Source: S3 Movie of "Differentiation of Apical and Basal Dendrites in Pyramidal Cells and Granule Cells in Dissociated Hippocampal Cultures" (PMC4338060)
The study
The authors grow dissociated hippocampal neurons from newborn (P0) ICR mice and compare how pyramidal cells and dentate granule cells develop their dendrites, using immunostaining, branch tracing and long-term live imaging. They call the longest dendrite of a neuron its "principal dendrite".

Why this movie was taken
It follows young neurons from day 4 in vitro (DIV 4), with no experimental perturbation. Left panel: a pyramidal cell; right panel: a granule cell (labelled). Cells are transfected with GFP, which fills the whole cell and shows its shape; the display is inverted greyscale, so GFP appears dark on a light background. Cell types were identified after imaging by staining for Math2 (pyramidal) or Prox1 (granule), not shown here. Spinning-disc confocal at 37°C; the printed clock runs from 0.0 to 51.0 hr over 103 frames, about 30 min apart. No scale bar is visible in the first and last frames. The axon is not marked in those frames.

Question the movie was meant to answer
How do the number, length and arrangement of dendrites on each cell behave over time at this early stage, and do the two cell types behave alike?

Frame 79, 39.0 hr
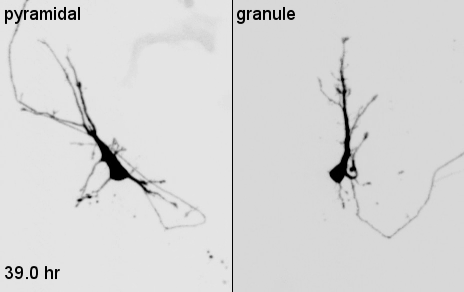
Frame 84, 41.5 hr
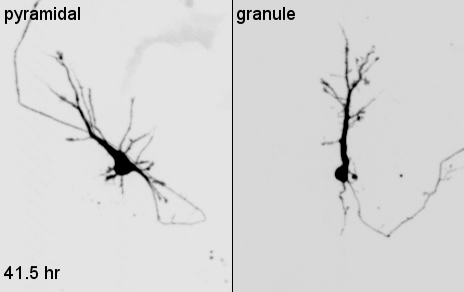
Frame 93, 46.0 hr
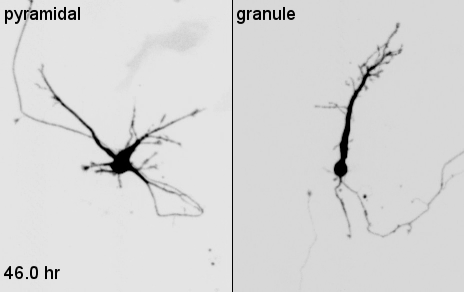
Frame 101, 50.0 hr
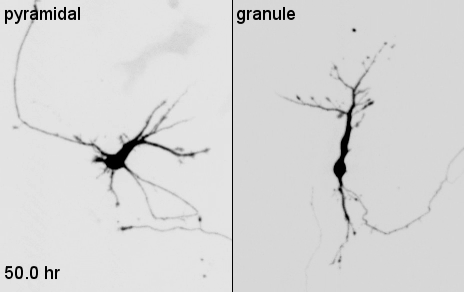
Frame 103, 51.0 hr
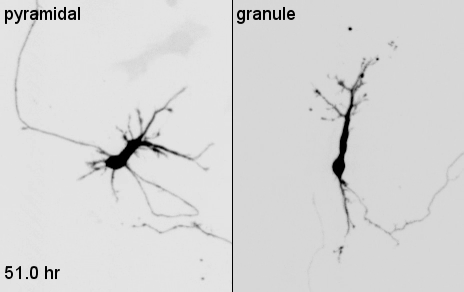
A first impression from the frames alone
An axon-carrying dendrite may form late, by merging of two adjacent roots. Seen: around 41.5-43.5 hr the axon and the opposing neurite leave the soma side by side. By about 45.5 hr they share one short stalk, which becomes stouter, and by 50 hr the axon branches from this dendrite. Established: axon-carrying dendrites are common in hippocampal neurons and are usually explained by where the axon first forms. Inference: two separate roots could become one by zippering, membrane filling between them, or the soma drawing back. The cell would then acquire the arrangement after polarity is set.

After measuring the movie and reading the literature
Axon root moves between cell body and dendrite
In one young granule cell filmed for two days, the axon's visible exit point moved from a dendrite to the cell body and later onto a stalk shared with another neurite, after two roots that had been clearly separate came together.

What could not be tested comes first: there is no z-stack, membrane or initial-segment label, no fixed mark, and only one granule cell at this age. The stalk-darkness test, the only one available, could not tell one shaft from two neurites side by side.

A neuron's axon may leave its cell body or one of its dendrites. The first reader suggested that this cell acquired an axon-carrying dendrite late, by two roots merging.

The observation holds in this one cell. For most of 22.5-39 h the axon and the opposing neurite entered the soma about 8-18 pixels apart. The gap shrank to 3-4.5 pixels at 40-42.5 h and to 0-2 from 44.5 h, with a few readings that do not fit. At 41.5 h they are still two peaks just below the soma. A shared stalk is then visible by eye from 45.5 h on. Measured, it is variable at first (0 pixels at 45 h, 6 at 45.5 h, 1 at 46 h), then 7-14 pixels, roughly 5-9 microns (scale). It darkens but barely widens.

It was not the first such state. At 12-13.5 h the axon left a thick lower dendrite 29-33 pixels from the soma centre; the distance fell to 4-7 pixels by 19.5-21.5 h as the soma shifted toward it. From about 28 to 39 h it shared a side stalk with another neurite. The exit point moved while the axon persisted.

The mechanism is inference. The lower soma edge rose six pixels from 41.5 to 45.5 h while the fork scattered by four; afterwards the fork moved outward. Soma retreat followed by zippering or filling fits, but zippering from the start is nearly as likely. Visibility over twelve frames, single-neurite width and a later taper into the soma favour one shaft, at about 65%.

None of three other movies repeats it; they begin later or use a perturbed cell.

The source paper shows this cell in Fig 5C and discusses dendrite replacement and the Golgi, not axon origin, in what I read. The nearest study opened, PMC11536041, found that axon-carrying dendrites come from a collateral (22 of 27) or bifurcation (5 of 27) of one precursor neurite at about DIV 1.5. The early dendrite here resembles that route. Late joining of separate roots was not found in nine literature searches. It is a lead from one cell: film many DIV 4-6 neurons with z-stacks, a live initial-segment label and fixed marks, and count conversions both ways.

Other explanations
(a) Two neurites lying over or alongside each other. For: projected images, stalk darkness close to the daughters' sum, roots already near resolution at 41.5 h. Against: a Y-shaped stalk visible in 12 consecutive frames, of single-neurite width, later tapering into the soma. About 30%.
(b) Zippering or fusion of the roots from the start. For: the gap closes from 6.4 to 0 px. Against: the soma edge also withdraws in the same hours; the two cannot be separated without a fixed mark. About 40% as the main first step.
(c) Roots always joined, hidden in the saturated soma. Against: they stood about 8-18 px apart around the soma for most of 22.5-39 h. About 5%. The cell did have an axon on a dendrite at 12-17.5 h, so the first reader's "formed late" is a return rather than a first event.
(d) A dendrite sprouting from the proximal axon, the published route. Against for the late event: the opposing neurite is visible as a separate process before joining. It fits the early event: at 8-11.5 h a dendrite grows from the bend in the axon.
(e) Drift, focus or bleaching. Against: root gap and stalk length are relative; background steady at 215-216.

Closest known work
Nearest, opened in passages: PMC11536041 (J Cell Biol 2024). Same: time-lapse of dissociated hippocampal neurons, DIV 0-5, on how an axon-carrying dendrite arises; collaterals grow and retract. It reports one precursor neurite giving a collateral (22 of 27) or bifurcating (5 of 27), around DIV 1.5. What is left as new: in one granule cell, two visibly separate roots coming to share a stalk at about DIV 6, after the axon had earlier gone from dendrite to soma. That is not described in the passages read.
PMC4338060 (source), opened: same cell, axon origin not discussed.
PMC9159749, PMC5684645, PMC10690106: abstracts only; they concern how common dendritic axon origins are, or their arbors, not a live change of origin.
Nine searches of the literature found no report of late joining of axon and dendrite roots.

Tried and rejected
Path merging under-reads stalk length because two paths run parallel inside one shaft; stalk length was taken from a row-by-row peak split instead. A width-based search for the axon's thin end failed, stopping inside the soma. The ridge trace of the axon jumped to another process or into the soma at about 9.5-11.5, 13, 22, 41, 46.5-47.5 and 49 h, and likely at 33-33.5 and 36.5 h; those were not used, so the 28-39 h side stalk rests on the pictures. Darkness tests of one shaft versus two were inconclusive. My earlier wording that the fork stayed at row 182 was wrong: it scattered between 178 and 182. Soma versus fork movement was not settled because no debris stayed fixed.

